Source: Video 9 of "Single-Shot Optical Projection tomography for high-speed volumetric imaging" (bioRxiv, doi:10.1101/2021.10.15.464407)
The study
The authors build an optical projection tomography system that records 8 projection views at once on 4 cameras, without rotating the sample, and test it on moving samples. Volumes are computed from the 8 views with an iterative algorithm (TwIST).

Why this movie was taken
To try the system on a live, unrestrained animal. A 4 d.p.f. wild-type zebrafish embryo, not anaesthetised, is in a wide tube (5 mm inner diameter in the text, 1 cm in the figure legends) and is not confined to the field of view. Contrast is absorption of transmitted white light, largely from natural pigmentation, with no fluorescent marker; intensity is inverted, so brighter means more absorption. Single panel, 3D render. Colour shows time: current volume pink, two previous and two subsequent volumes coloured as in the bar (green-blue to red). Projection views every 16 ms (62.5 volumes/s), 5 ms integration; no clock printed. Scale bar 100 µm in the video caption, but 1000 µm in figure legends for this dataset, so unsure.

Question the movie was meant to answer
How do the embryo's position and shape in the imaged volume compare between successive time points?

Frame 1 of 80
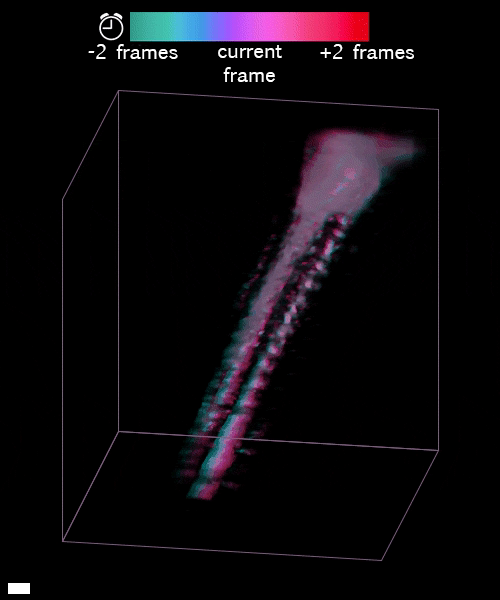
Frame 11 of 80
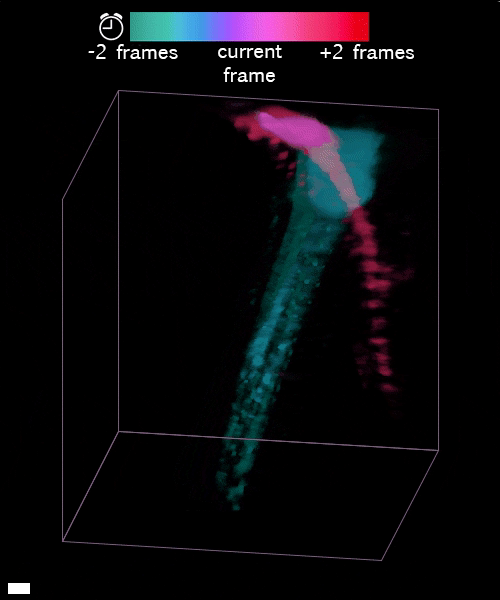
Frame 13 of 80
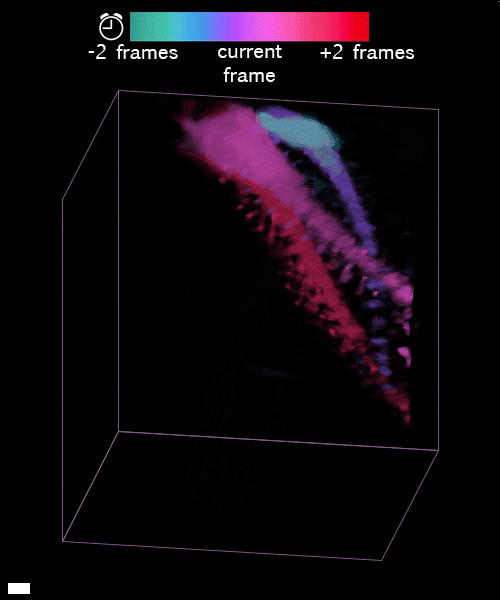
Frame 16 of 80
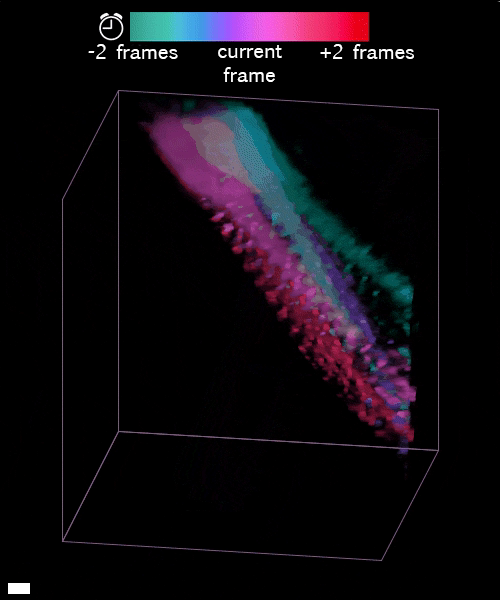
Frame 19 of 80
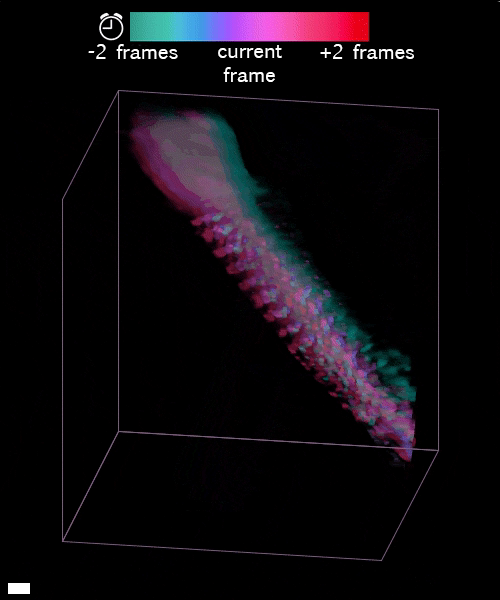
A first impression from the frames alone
Four successive fast turns rotate the fish the same way in this view and add up to almost a full circle. Seen: the anterior end points steeply up at the start and up to the opposite side in frame 19. It then points sideways and down (frames 24-37), steeply down (43-46), and up again (48-62). Each large step has the same projected sense; only smaller counter-swings go back. Rough angles from the contact sheets are 65, 125, 200-212, 258-289, about 419 and then 394 degrees, so about 330 degrees in roughly 0.8 s with little net travel. The notes treat each turn alone. Established: larvae can string together same-direction turns through hindbrain turn-bias circuits, and they can circle when light conditions change or vestibular input is abnormal. Inference: this could be a tight loop or corkscrew driven by one persistent bias. If the fish rolls between turns, the same projected sense could come from alternating body sides, and four turns are few.

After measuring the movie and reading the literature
Young zebrafish keeps turning one way, nearly looping
In about 0.6 s one freely moving four-day-old zebrafish larva turned through most of a full circle in three fast bouts (3 of 3 with net turning to the same side of its body), but three bouts in one animal are too few to show a lasting preference.

A wild-type, unanaesthetised zebrafish larva, four days old, swims in a wide tube while volumes are taken every 16 ms. The first reader saw fast turns go the same way on screen and nearly close a circle, and warned that a rolling fish could produce this with alternating body sides. What cannot be tested comes first: there is one larva and no record of stimulus, walls or gravity, so the cause stays open.

The geometry can be tested, because Videos 6 and 7 are the same acquisition from other directions. I derived 3D headings twice, from landmarks in two views and from Video 7's depth colours. They agree within 10 degrees at four rest poses. Heading advances by about 60 and 85 degrees, then by about 85 and 118 within a third bout. The total is roughly 320-330 degrees between 0.18 and 0.8 s, and the larva ends 23-34 degrees from its starting direction. So there are three bouts, not four turns.

The dorsal pigment row and the yolk give a body frame. In 3 of 3 bouts the net rotation has the same sign about the dorsal direction, and landmark jitter flips at most 2% of draws at any step.

Several measurements count against a tidy story. The larva does roll, by about 50 degrees one way and then back, though not enough to reverse the sign. The third bout contains back-swings of 14 and 32 degrees, then a 161-degree jump; its sense rests on the C-bend at 768 ms, where the head segment already points the way of the turn. A swapped head end at the last pose would reverse that step. Posture is not side-lying throughout: the first two poses are belly-up or, if the image is inverted, dorsal-up, and only the later two are on the side. Frames 67-78 look like a continuation, but slices could not confirm it. Left or right cannot be named because the renders disagree in handedness.

Three bouts share a side by chance one time in four. Larvae are known to chain same-side turns (PMC4841782, opened) and to loop after light loss (PMC8685292, opened). Here the light is on, and the bouts are larger and closer together than routine swimming. Struggle- or escape-like bouts in a confined larva are my preferred reading, at about 50%, and are inferred.

The paper shows the poses (Figures 8 and 9) and says only that the fish orients freely; the supplement adds nothing on turning. What is left is modest: one larva in which 3D data give the same body-frame turn sign in 3 of 3 large bouts. Tracking several larvae with gravity and walls marked would decide the cause.

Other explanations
1. Ordinary persistence of turn side (hindbrain turn-state chains): about 20%. For: such runs are well documented. Against: these bouts are larger and closer together than routine turns; n = 3.
2. Chance run of same-side bouts: about 15%; p = 0.25 for 3 of 3, not rejected.
3. Wall deflection or water flow in the tube: about 10%. Wall out of view; turns include active bending.
4. Vestibular or buoyancy fault: under 5%. Wild type; posture unresolved.
5. Light-search circling: under 3%. Transmitted light is on in every volume.
6. Projection, wrong head end or sign reversal by rolling (a bout not really same-sided): about 15% as a challenge to the observation, separate from the causes above. Against: two heading sources agree within 10 deg; yolk or head is visible in the first three rest poses. For: fourth-pose head is inferred from 784 ms, the taper, and bulk re-entering at frames 67-68; rolls of about 50 deg are real.

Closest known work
Nearest opened: PMC4841782. Free-swimming larvae chain same-direction turns, on average for about 5 bouts, one bout per 1.22 s; 45% of bouts are in streaks of 5 or more. Same: a same-side run. Left as new: only that 3 of 3 large, closely spaced bouts in one larva share a side, seen in 3D with roll measured.
PMC8685292 (opened): larvae circle left or right after light loss, 6 dpf, over 30 s. Differs: light is on here.
PMC4213728 (abstract only): manganese-treated larvae float on their sides and swim in circles. Differs: toxic treatment; side posture here is only partial.
PMC6783269, PMC11584107 (abstracts): vertical swimming and vestibular sense. Differs: no near-360 deg loop in the abstracts.
PMC10281257 (abstract): swim bladder inflation, context only.
PMC10621986 (opening): 3D pose tracking, a method that could test this.
PMC9514119 (abstract): circular seizure swimming in 3D. Differs: epileptic model.

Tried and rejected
Tests needed: (a) 3D heading rather than projection: run, passed. (b) Dorsal side at each pose: run, sign held, weakest at T2 (+0.53 with the pose-2 dorsal vector). (c) Roll between poses: run, went partly against me: -49, +58, +7 deg, so 'no roll' is withdrawn. (d) Upright or on its side: run, went against 'side-lying throughout', withdrawn. (e) Head-swap at the fourth pose: run, would reverse the last step. (f) Sense of the 768-784 ms step: head segment supports it, whole-body axis does not (two reversals, then 161 deg). (g) Later bouts: slices inconclusive, not counted. (h) Cause, wall, gravity, second fish: cannot be run. Rejected: four turns as independent events; light-loss circling; naming left or right. Automatic PCA was not trusted at 192, 432 and 1136-1184 ms (blur, bending, cropping). Video 7 at 192 ms is a failed reconstruction.

